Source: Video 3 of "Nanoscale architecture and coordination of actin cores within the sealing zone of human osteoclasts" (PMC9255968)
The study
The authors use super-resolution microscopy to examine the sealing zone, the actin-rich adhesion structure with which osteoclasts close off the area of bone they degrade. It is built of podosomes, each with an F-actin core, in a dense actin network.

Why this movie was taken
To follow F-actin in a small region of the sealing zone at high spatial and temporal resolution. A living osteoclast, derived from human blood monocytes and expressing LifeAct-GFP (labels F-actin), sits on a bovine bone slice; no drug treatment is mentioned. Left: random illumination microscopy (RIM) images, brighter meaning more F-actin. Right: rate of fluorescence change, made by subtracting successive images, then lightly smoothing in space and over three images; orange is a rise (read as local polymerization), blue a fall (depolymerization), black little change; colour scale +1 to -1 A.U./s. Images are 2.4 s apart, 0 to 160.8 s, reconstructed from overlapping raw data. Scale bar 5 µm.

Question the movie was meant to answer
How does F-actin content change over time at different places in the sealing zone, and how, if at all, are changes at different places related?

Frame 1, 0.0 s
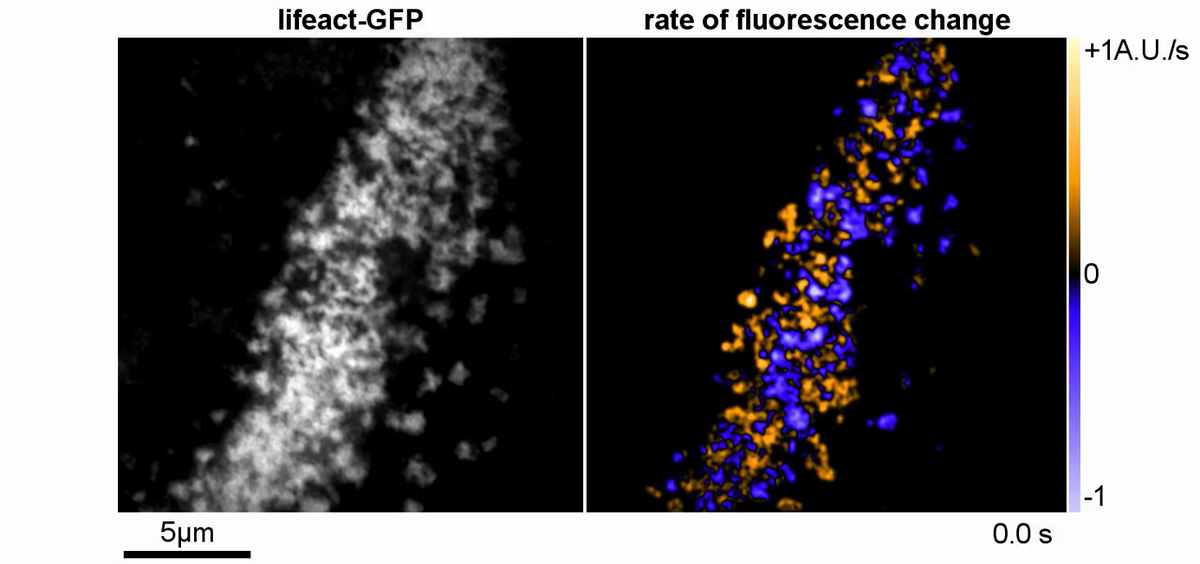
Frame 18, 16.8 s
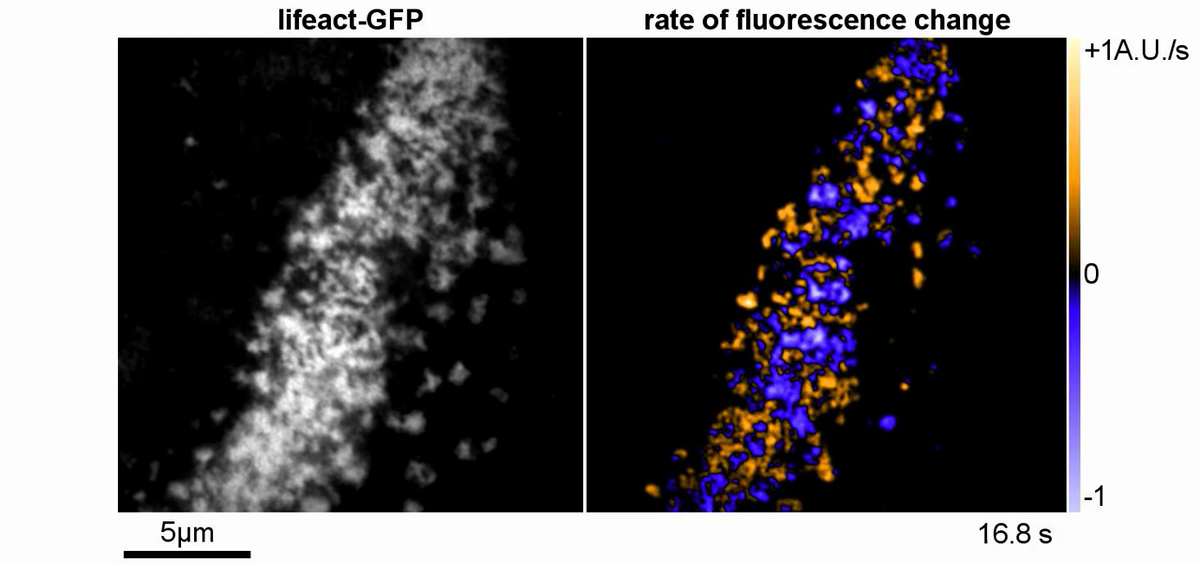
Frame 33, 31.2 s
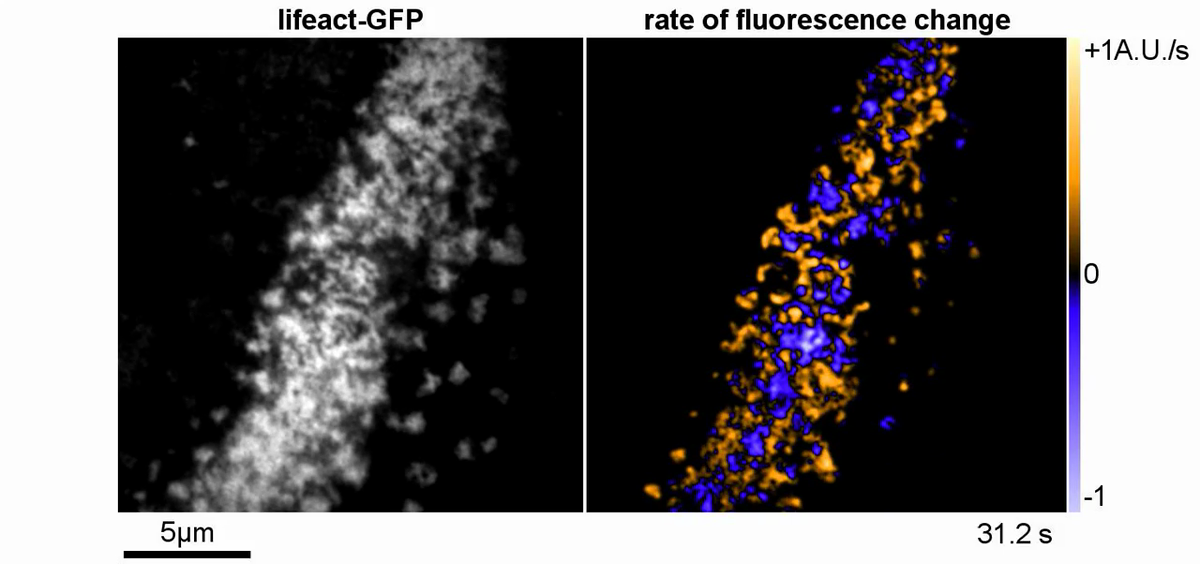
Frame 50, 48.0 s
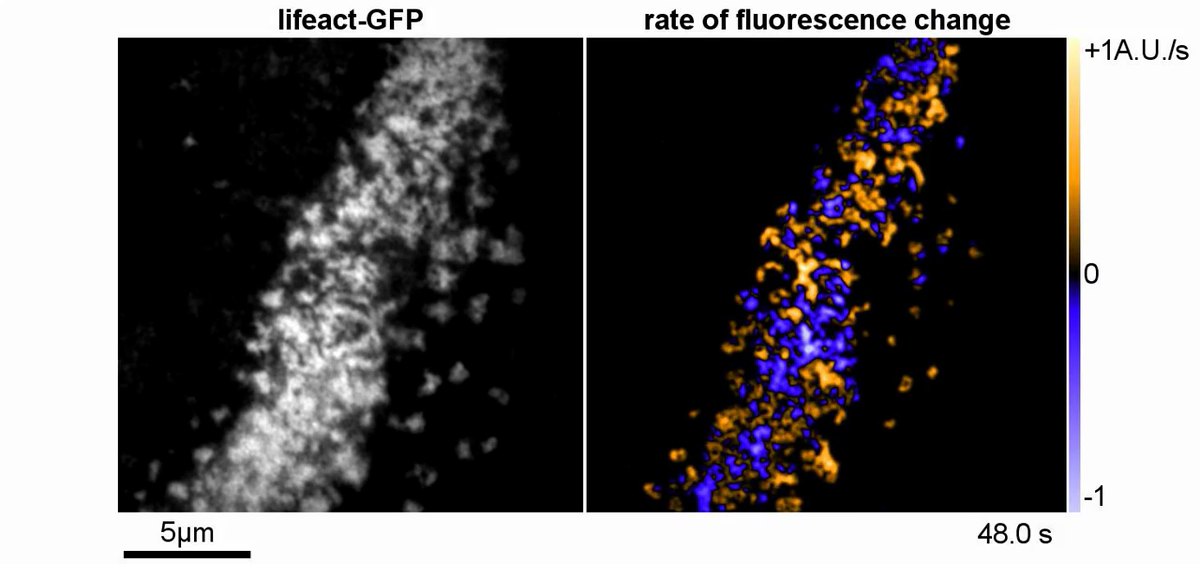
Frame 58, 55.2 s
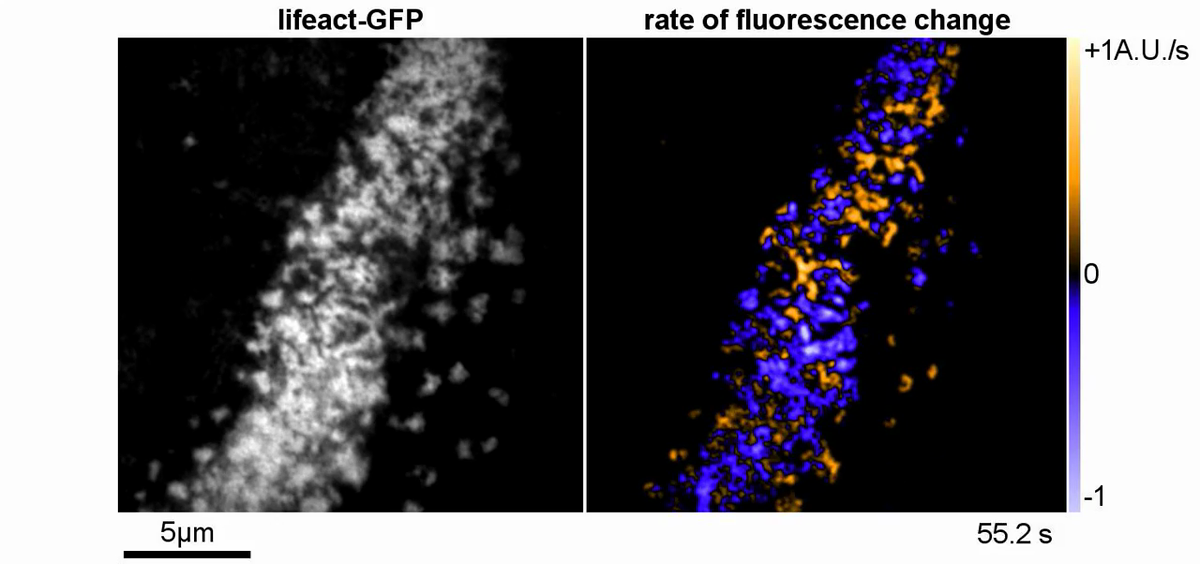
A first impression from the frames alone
F-actin rises and falls in micrometre-scale groups of neighbouring cores, so the belt is a mosaic of small, partly synchronous domains. Seen: gain and loss fill coherent patches from about 1 µm to a few µm that keep their sign over many frames, while adjoining patches have the opposite sign and the belt's outline holds. The earlier notes put the correlation of rates below about 1-2 µm. Inference: the unit of turnover is neither a lone core nor the whole sealing zone but a small cluster of cores, probably coupled through linking actin, shared adhesion or local regulators. Staggered domains could renew actin without opening the whole seal. Part of the patch size and persistence comes from smoothing and from the long difference window.

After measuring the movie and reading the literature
Neighbouring actin cores brighten and dim together locally
In the actin ring that seals a bone-eating cell to bone, cores about one micrometre apart tend to gain and lose actin together, weakly in this movie and clearly in two others, which is the source paper's own main result.

An osteoclast seals itself to bone with a belt of actin cores. The first reader saw gain and loss of F-actin in small patches of opposite sign and proposed clusters of cores as the unit of turnover.

What counts against it comes first. In this movie the effect is weak. Below 0.9 um, simulated independent cores blurred by 421 nm match or exceed the data. At 0.9-1.35 um the correlation is 0.072 with a standard error of 0.038, though 0 of 20 simulations reach it. The coloured panel also exaggerates persistence: it behaves like a 24 s difference rather than the 2.4 s one described.

The patches are nevertheless seen, and the grey images support them. After correcting 34 nm of drift and removing a 7% belt-wide change, 24 s differences still correlate 0.11 at 1 um, whereas static structure loses correlation by 0.65 um and fast noise sooner. At 0.9-1.35 um the correlation exceeds independent cores in 3 of 3 RIM movies, and is much clearer in Videos 5 and 4 (0.226 and 0.184). Widefield Video 2 shows only a trace. Local synchrony is therefore likely in these fields; I claim nothing wider.

The cause is untested. No movie perturbs linking actin, adhesion or myosin, and small height changes could contribute. One part of the mechanism, that paxillin marks cluster borders, could be tested. In Video 5, more paxillin between cores went with only marginally lower correlation (partial r about -0.06, p 0.07-0.16); in Video 4 there was no effect. Simulated paxillin-bounded islets of matching correlation gave -0.224 and -0.174, and a graded field about -0.01 in Video 5. So 2 of 2 movies lean towards a graded field, but weak islets remain possible and the movies are compressed. A test of whether the same pairs stay together failed its own control and is withdrawn.

The central claim is not new. It is the source paper's headline: Figure 3 shows this cell, with Pearson coefficient against distance for about 2,840 cores in 10 sealing zones. Figure 5 links clusters to paxillin, Figure 6 draws the islet model, and the Discussion proposes alternating sealing and relaxing. Neighbour synchrony was known in dendritic-cell podosome clusters and, as cited, in macrophages.

The remaining question is whether islets are discrete and lasting or a field that fades with distance. Longer two-colour raw recordings would settle it. I score it low because it is already reported.

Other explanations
1. Blur, core size, smoothing and long difference window alone (about 0.08 as sole cause). For: explains Video 3 below 0.9 um and, at 421 nm, Video 4 at 0.6-0.75 um is reached in 3 of 20 simulations; RIM images share raw speckles. Against: every other bin in Videos 4 and 5, and 0.9-2 um in Video 3.
2. Belt-wide focus or scaling change (about 0.02 as sole cause). For: 7% rise and fall with moving background. Against: removed before measuring.
3. Local height changes within the roughly 300 nm axial resolution (about 0.1). Would give such patches; cannot be tested with single-plane movies.
4. Paxillin-bounded islets versus a graded field. More paxillin between two cores barely lowered their correlation: Video 5 partial r -0.05 to -0.066 (shift-null p 0.16 and 0.07), Video 4 0.00 to 0.02. Simulated paxillin-bounded islets with matching correlation gave -0.224 sd 0.026 and -0.174 sd 0.044; graded fields about -0.01 sd 0.03 (Video 5 only). Weak islets (rho 0.2: -0.093 sd 0.031 in Video 5; -0.062 sd 0.050 in Video 4) are not excluded. For the paper's reading: Video 5 has the expected sign.

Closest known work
PMC9255968 (source, opened): same synchrony, clusters, mechanism idea and staggered sealing; nearest known work. Left as new: only my independent-core null and paxillin-border test. PMC5062568 (passages opened): dendritic-cell podosome clusters; neighbours fluctuate together, distant pairs do not, flow correlation to 6-8 um; not a sealing zone. PMC10202956 (passages opened): dendritic-cell podosome waves from actin diffusion, a graded mechanism; not a sealing zone. Proag 2015 (not opened; as cited): macrophage neighbours synchronous below 1.8 um.

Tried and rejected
Split-half repeatability of pairs is withdrawn as evidence: in the check run the data gave 0.03-0.04 in all three RIM movies, but simulations with no islets already gave 0.14-0.19, so my phase-randomised control is biased; the 0.17 in a check used other distances and covariates and is not relied on. Video 2 pair persistence: no lasting preference at 0.75-1.1 um, but weak islets (rho 0.2) could not be told from none. First core detection (115 cores) was too sparse; first Video 2 run failed. Travelling waves, height changes and perturbations were not tested.

